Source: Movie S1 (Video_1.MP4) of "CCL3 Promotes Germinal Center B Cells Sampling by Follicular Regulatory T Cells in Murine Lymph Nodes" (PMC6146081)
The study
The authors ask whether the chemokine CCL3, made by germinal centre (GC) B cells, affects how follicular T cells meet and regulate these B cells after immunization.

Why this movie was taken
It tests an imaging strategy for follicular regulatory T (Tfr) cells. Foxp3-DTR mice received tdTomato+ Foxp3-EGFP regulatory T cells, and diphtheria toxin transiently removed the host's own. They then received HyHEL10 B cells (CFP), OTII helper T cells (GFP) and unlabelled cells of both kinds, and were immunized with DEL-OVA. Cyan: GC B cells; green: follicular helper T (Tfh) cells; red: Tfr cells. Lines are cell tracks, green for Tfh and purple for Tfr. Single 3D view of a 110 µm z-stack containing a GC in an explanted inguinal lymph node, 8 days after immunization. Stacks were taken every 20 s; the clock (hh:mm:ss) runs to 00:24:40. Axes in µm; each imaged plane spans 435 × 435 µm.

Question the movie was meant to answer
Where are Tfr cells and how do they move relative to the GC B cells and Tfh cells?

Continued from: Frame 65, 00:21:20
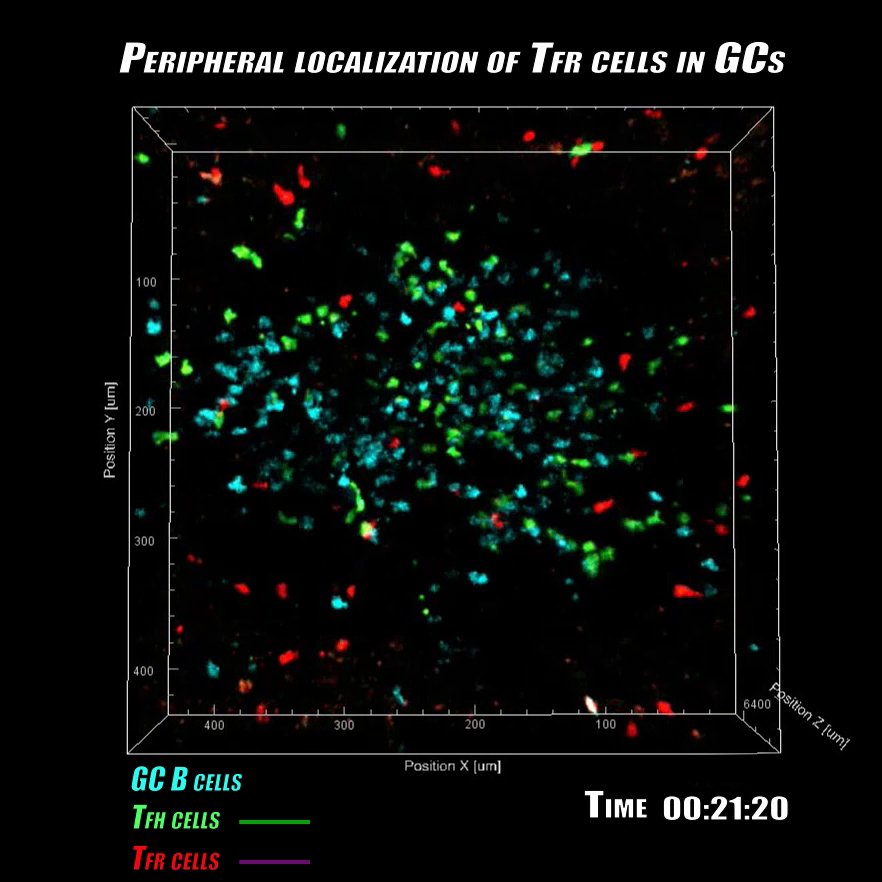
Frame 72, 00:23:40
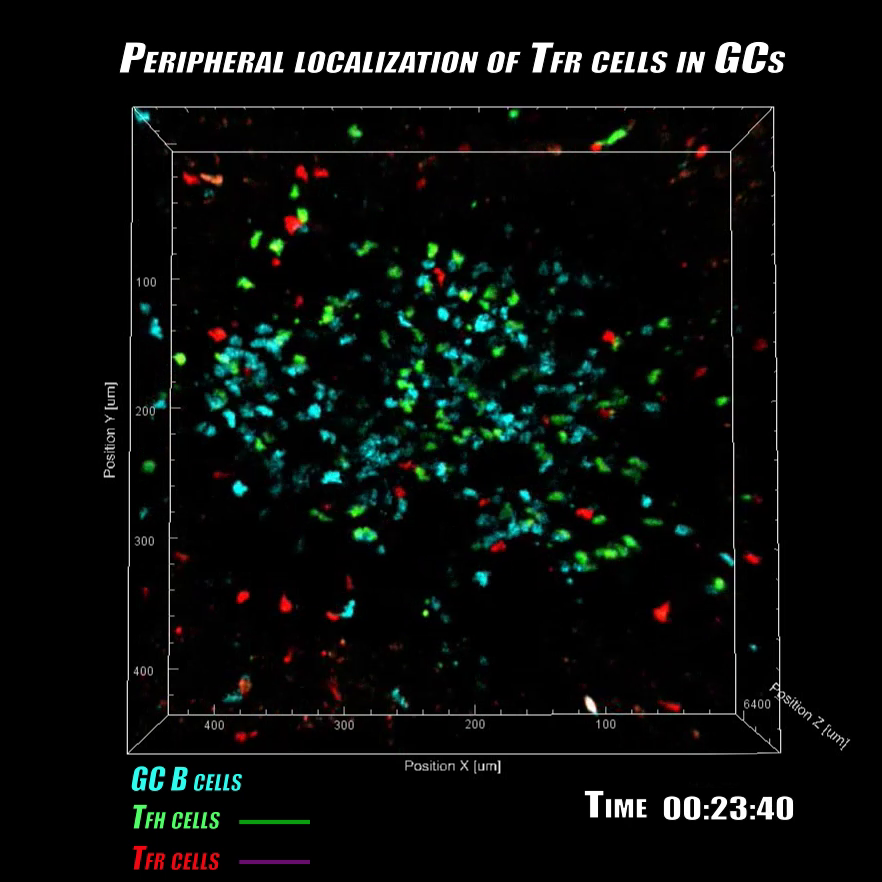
The Tfr cells now show sustained crawling through B-cell-rich tissue, although most remain at or outside the GC border. In the smaller lobe, one travels inward from the outer edge, about 30 µm through CFP+ cells (roughly 13 µm/min), then fades, probably in depth. In the main cluster, another crawls outward about 25 µm in 100 s, then nearly stops among B and Tfh cells near the upper margin. These opposite paths show that Tfr cells can travel both ways inside the B-cell area, so peripheral enrichment may reflect brief residence or return as much as blocked entry.

On the far flank, the incoming Tfr cell runs another 35–40 µm into the margin (roughly 16 µm/min) and ends overlapping a Tfh cell. Nearby, another advances about 20 µm and ends beside a Tfh cell. Beyond the upper border, a Tfr cell reaches a Tfh cell and stays against it for about 1 min 40 s, a pause consistent with adhesion, while the overlapping pair on the lower border separates. Neither suppression nor any CCL3 effect can be read from these encounters.

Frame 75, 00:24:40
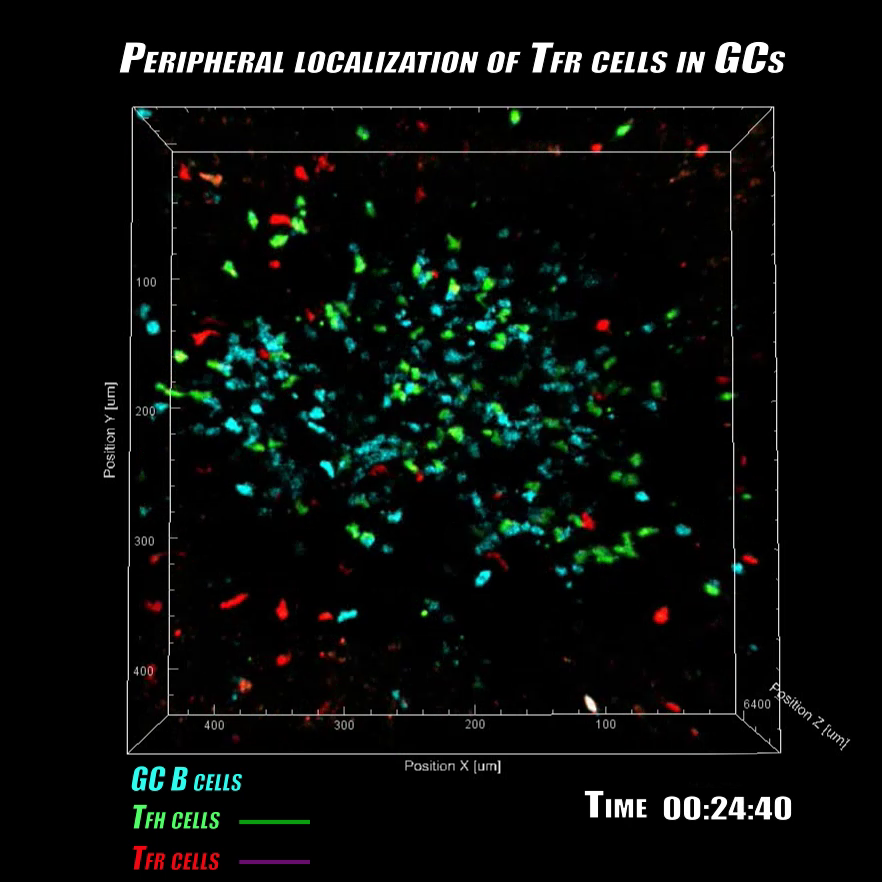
As the movie ends, the Tfr cells are still exchanging partners around the GC while a few work among its B cells. Beyond the upper border, the paused Tfr cell stretches and pulls away from its Tfh partner, ending close to another, so that adhesion was transient. In the smaller lobe, tdTomato signal brightens among B cells after moving about 15–20 µm, mostly in the first 20 s; it is probably the cell that faded earlier, which supports a depth change.

In the notch between the lobes, two Tfr cells diverge: one runs about 25 µm in 1 min to the edge of a B-cell patch, while the other briefly overlaps a Tfh cell and moves past it. The cell near the upper margin hardly moves and dims.

Overall, Tfr cells are motile, sparse and mostly peripheral, with limited B-cell-zone entry. That suits short, serial regulation, but testing CCL3 requires comparison with CCL3-deficient B cells.

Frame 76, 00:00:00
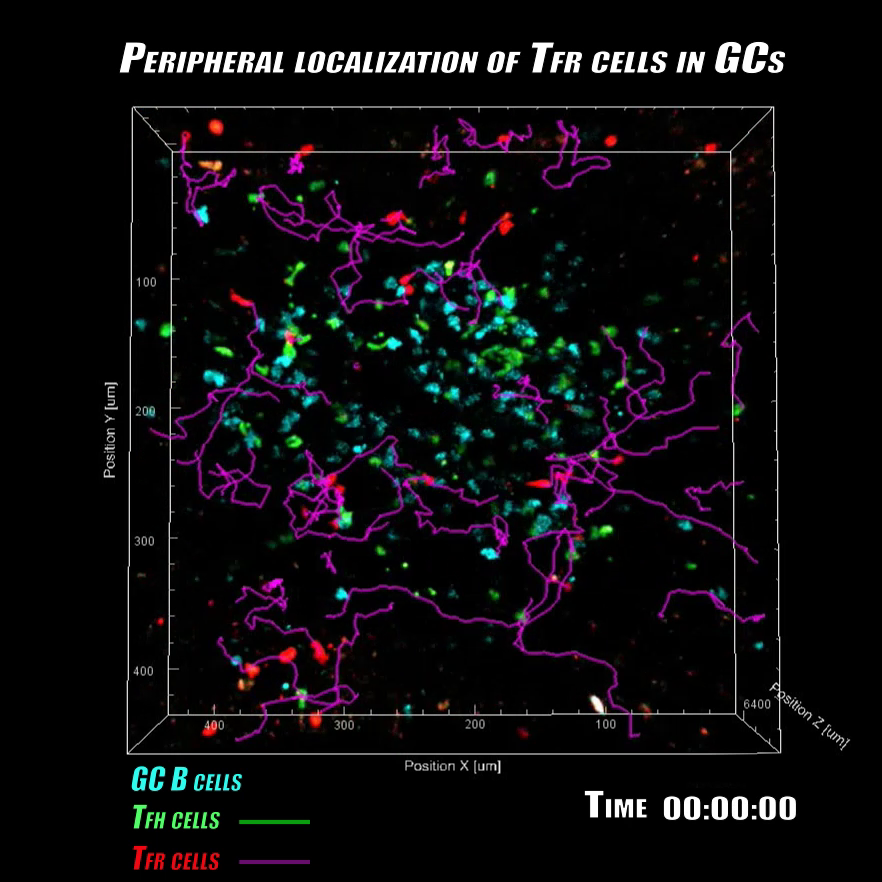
The movie has restarted at time zero with each tracked Tfr cell's path drawn in, so this is the same 25 minutes summarised rather than a new state. The tracks confirm that Tfr cells mostly work around the GC: they border both lobes, while the main cluster's core holds only one small group of paths, about 40 µm across. It joins a nearly straight run, which fits the dim cell that crawled inside early, to a tight knot where the later tdTomato+ spot lingered. Tfr cells therefore do visit and stay in the core now and then, and dim, deep cells may be under-tracked.

Migration differs by place. In the notch below the lobes, paths loop back beside B and Tfh cells, as expected for repeated local sampling. Outside the GC, some run over 100 µm with few turns. Several cross the smaller lobe or dip into the upper B-cell layer. Many run to or from the border, so the rim is also an exchange zone. Shared routes could reflect stromal guidance, but projection can also superimpose paths. CCL3's role remains untested.

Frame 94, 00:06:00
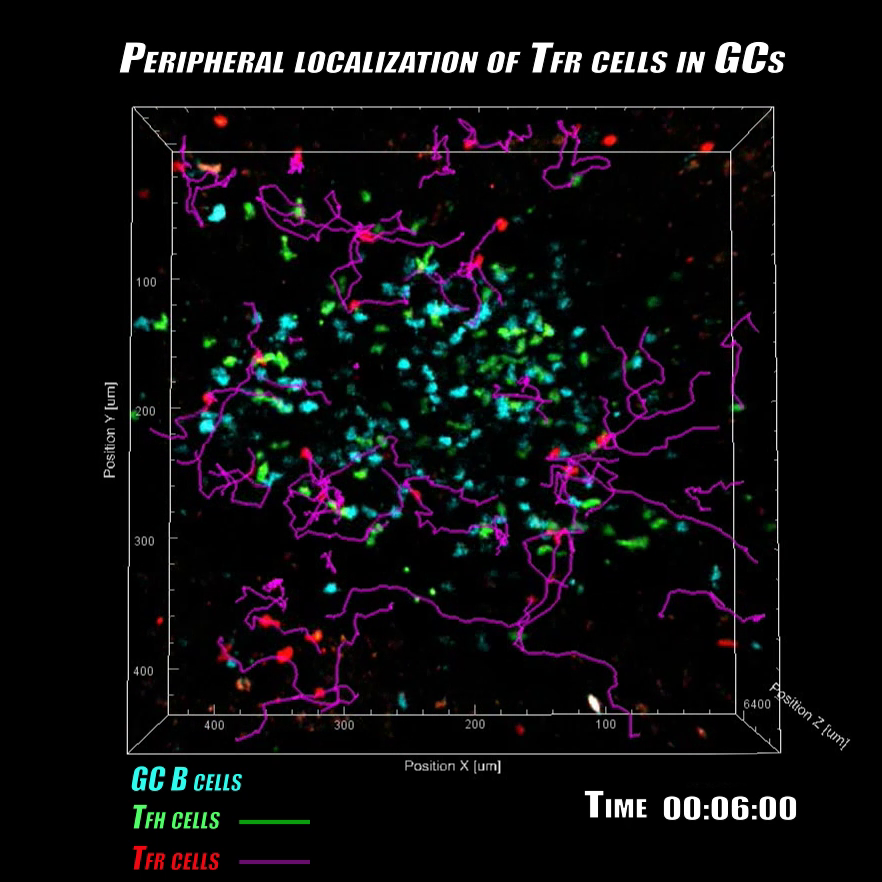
The Tfr cells switch between holding and crawling, so neighbours that share a niche soon part. This replay of the same minutes shows two Tfr cells in the upper B-cell layer resolving by 1 min. One crawls roughly 50–55 µm along the B-rich margin, passing near Tfh cells. The other stays near B cells until about 3 min, then runs roughly 40 µm in the opposite direction (about 13 µm/min), so its hold was probably a brief adhesion before release.

The smaller lobe gains Tfr cells from its edge: one moves inward about 50 µm (8 µm/min net) and ends against Tfh cells, while another comes in from outside and reaches B cells. A third holds beside Tfh cells, then vanishes by about 4 min. Its very short track probably reflects loss in depth, so track length understates residence; a still smaller mark in the gap between lobes belongs to a Tfr cell that stays put for over 2 min, then fades. Tfr cells in the lower notch stay within their looping paths, supporting local resampling.

Inside the main cluster, one dim Tfr cell follows the straight core path for about 40 µm by 3 min 40 s, holds, then fades around 5 min. No bright Tfr cell crosses the core.

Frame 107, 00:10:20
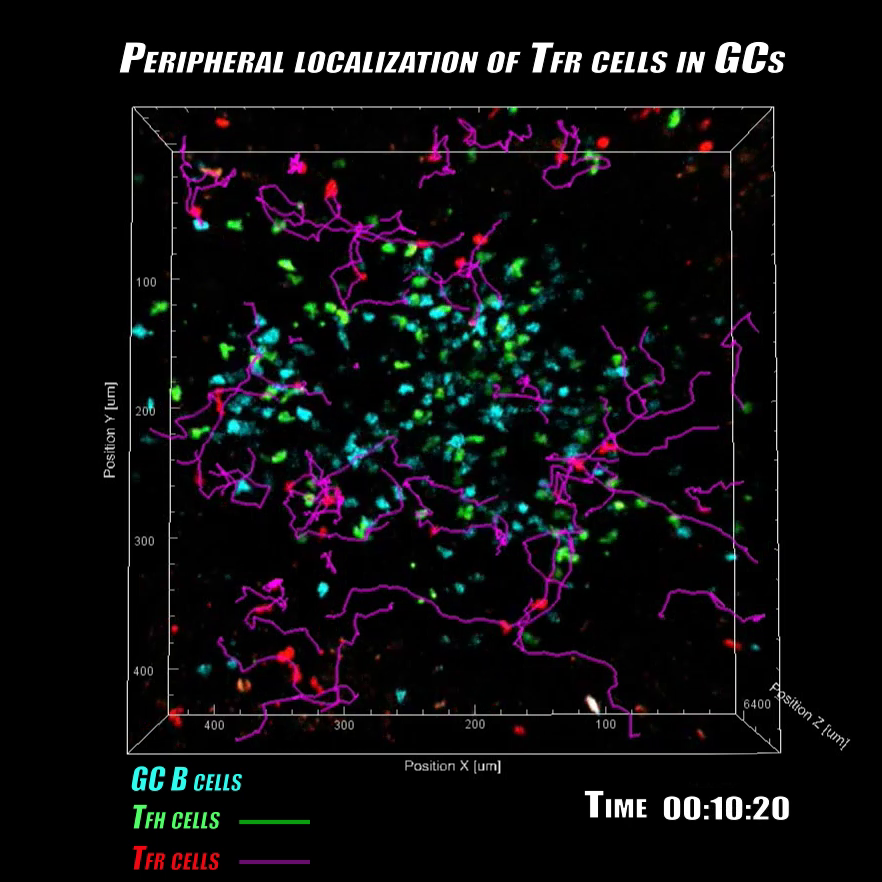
The Tfr cells show a wider range of residence times than I described, with some holding for over 4 min while neighbours crawl away. At the outer edge of the smaller lobe, one stays beside B cells, shifting only about 10 µm, and another remains similarly slow in the upper B-cell layer. My earlier emphasis on "short" visits was therefore incomplete. Such holds fit prolonged adhesion, but binding and suppression are not visible.

Near these cells, a Tfr cell lingers by a Tfh cell until about 8 min 20 s, then moves about 20 µm outward. Another crawls about 40 µm away from the GC. A third brightens near the upper margin from about 7 min 20 s, probably rising from another depth, holds still for about a minute, then runs along the edge at roughly 16 µm/min, so a Tfr cell can switch from holding to fast crawling within about 20 s.

Below the GC, two Tfr cells end about 30 µm apart on the same outward route, which could follow shared stroma. In the lower notch, several bunch around Tfh cells. The core still shows no bright Tfr crossing.

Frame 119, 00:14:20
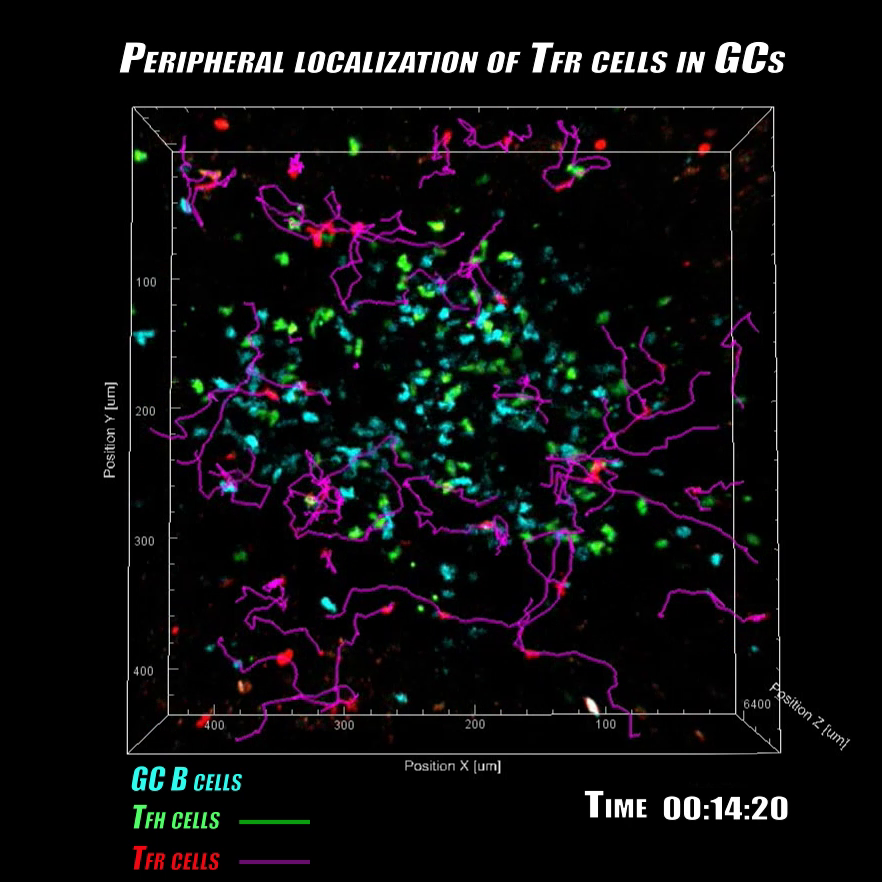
The Tfr cells are redistributing within a stable GC, with holding, entry and departure side by side. In the smaller lobe, one stays among Tfh and B cells for all 4 min, shifting under 10 µm, while a second crawls about 25 µm inward toward it in the last 2 min (roughly 13 µm/min). The earlier "brief encounter" reading was therefore too short for the first cell; adhesion is likely, but suppression is not visible.

Along the upper margin, one Tfr cell moves about 40 µm into the outer B-cell layer, then almost stops for over a minute. Another leaves that layer, covering about 30 µm in 2 min, and gathers with other Tfr cells just outside. Such opposite moves argue against one shared attractant dominating, unless the cells differ in responsiveness.

In the gap between lobes, a small tdTomato+ spot appears for about 80 s, roughly 10 µm from the short track mark there and with no path of its own, then vanishes, probably a cell changing depth. The gap is thus visited more often than the drawn paths show, but no bright Tfr cell crosses the main core.

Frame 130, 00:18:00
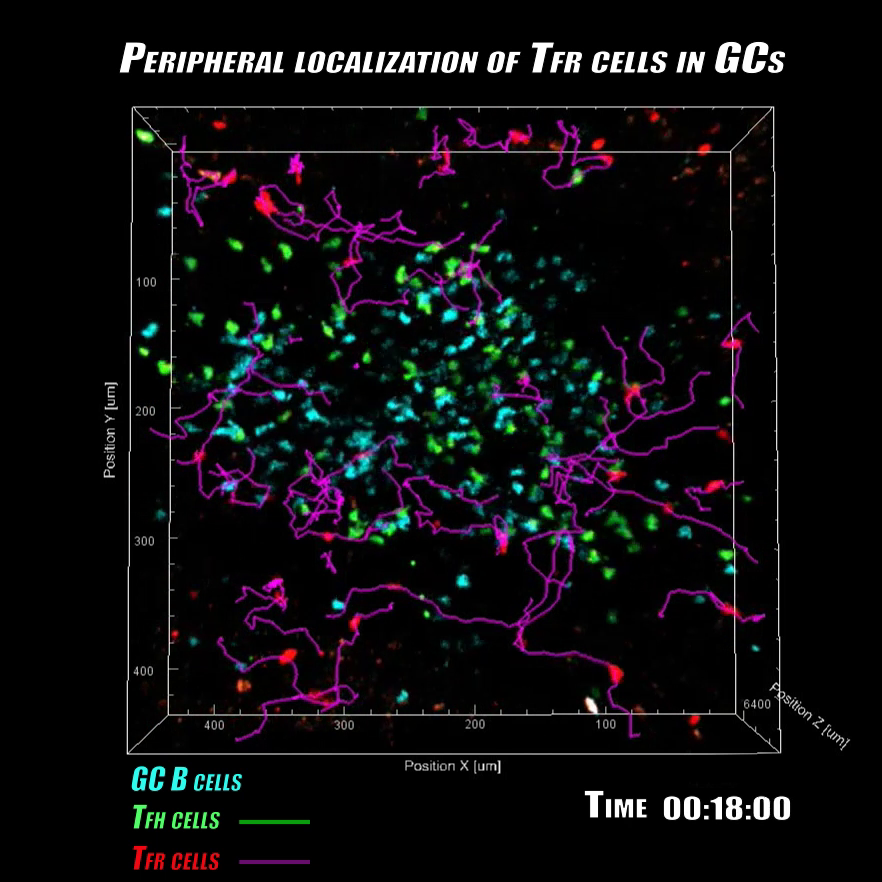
The Tfr cells are leaving, re-entering and lingering within the same border network. Just outside the upper margin, a gathered group overlaps a Tfh cell for over a minute, then at least two shift together about 45 µm outward. A neighbour instead turns back about 25 µm toward the GC, so proximity does not impose one direction.

In the notch, a Tfr cell moves about 40 µm from beside Tfh cells into the dense CFP+ patch and slows as mixed tdTomato–CFP signal. In the smaller lobe, one Tfr cell advances toward the gap between lobes, holds for about a minute, then vanishes, probably in depth, so the adhesion suggested earlier was transient.

Below the GC, one crawls about 60 µm outward (roughly 17 µm/min), while another follows its route about 5 min behind and ends near where the first began. Two cells taking one path at different times makes shared stromal guidance more plausible. In the core, a tdTomato+ spot persists for about 3 min, ranging under 10 µm and overlapping a Tfh cell late on, so a Tfr cell can linger deep inside beside a possible partner.

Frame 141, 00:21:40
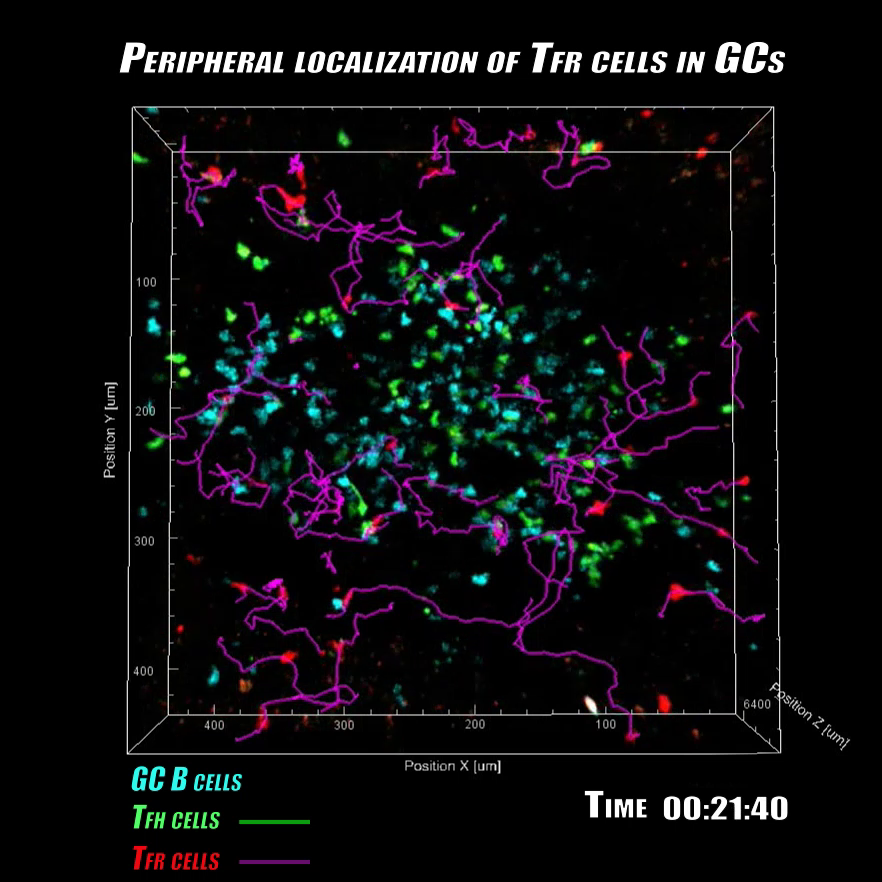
The Tfr cells are feeding back into the GC rim from outside as well as leaving it, and their pace changes along the way. At the smaller lobe, one crawls about 45 µm inward, starting at roughly 8 µm/min and speeding up to about 15 µm/min in the last 2 min as it runs among CFP+ B cells. Dense B cells therefore do not necessarily slow it. Above the gap, another approaches steadily, about 30 µm at 8 µm/min, and stops short of the lobes. On the far flank, one comes in about 50–60 µm at 18–19 µm/min, while a neighbour runs about 40 µm outward.

The Tfr cell overlapping the dense CFP+ patch emerges at its inner edge by about 19 min 20 s, then shifts under 10 µm for over 2 min, consistent with local adhesion. Outside the upper margin, one that had left turns back, stretches and ends against a Tfh cell, so departure can be reversible.

A tdTomato+ spot appears briefly in the gap and another brightens in the upper B-cell layer, probably through depth changes. No bright Tfr cell crosses the core.

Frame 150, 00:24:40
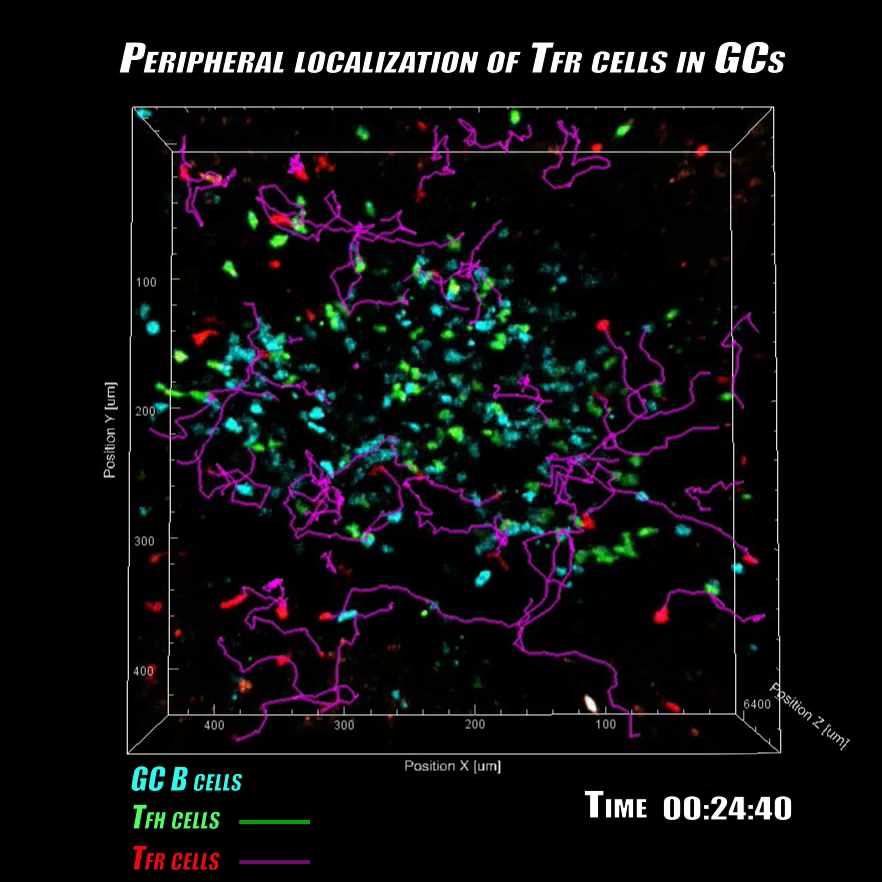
The Tfr cells can pass through B-cell-rich tissue without settling there, which supports limited residence over absolute exclusion. In the smaller lobe, the one that had come in from the flank continues about 40 µm in 3 min (roughly 14 µm/min), dims partway, then brightens and slows near the upper side among CFP+ B cells. Its continuous track favours one cell changing depth. Another emerges at that edge and crawls about 25–30 µm outward in 2 min.

In the notch, the Tfr cell held beside the dense CFP+ patch slips away, so that adhesion was transient; a second then separates from it past a Tfh cell. Another works about 25 µm through the main cluster's upper layer before stalling and dimming. On the far flank, one leaves steadily at about 10 µm/min, while another continues about 50 µm into the margin (roughly 16 µm/min) and passes Tfh cells.

Outside, a Tfr cell overlaps its Tfh partner for about 2 min, then stretches away. No bright Tfr cell crosses the main core. Peripheral enrichment therefore looks dynamic, but its link to CCL3 remains untested.

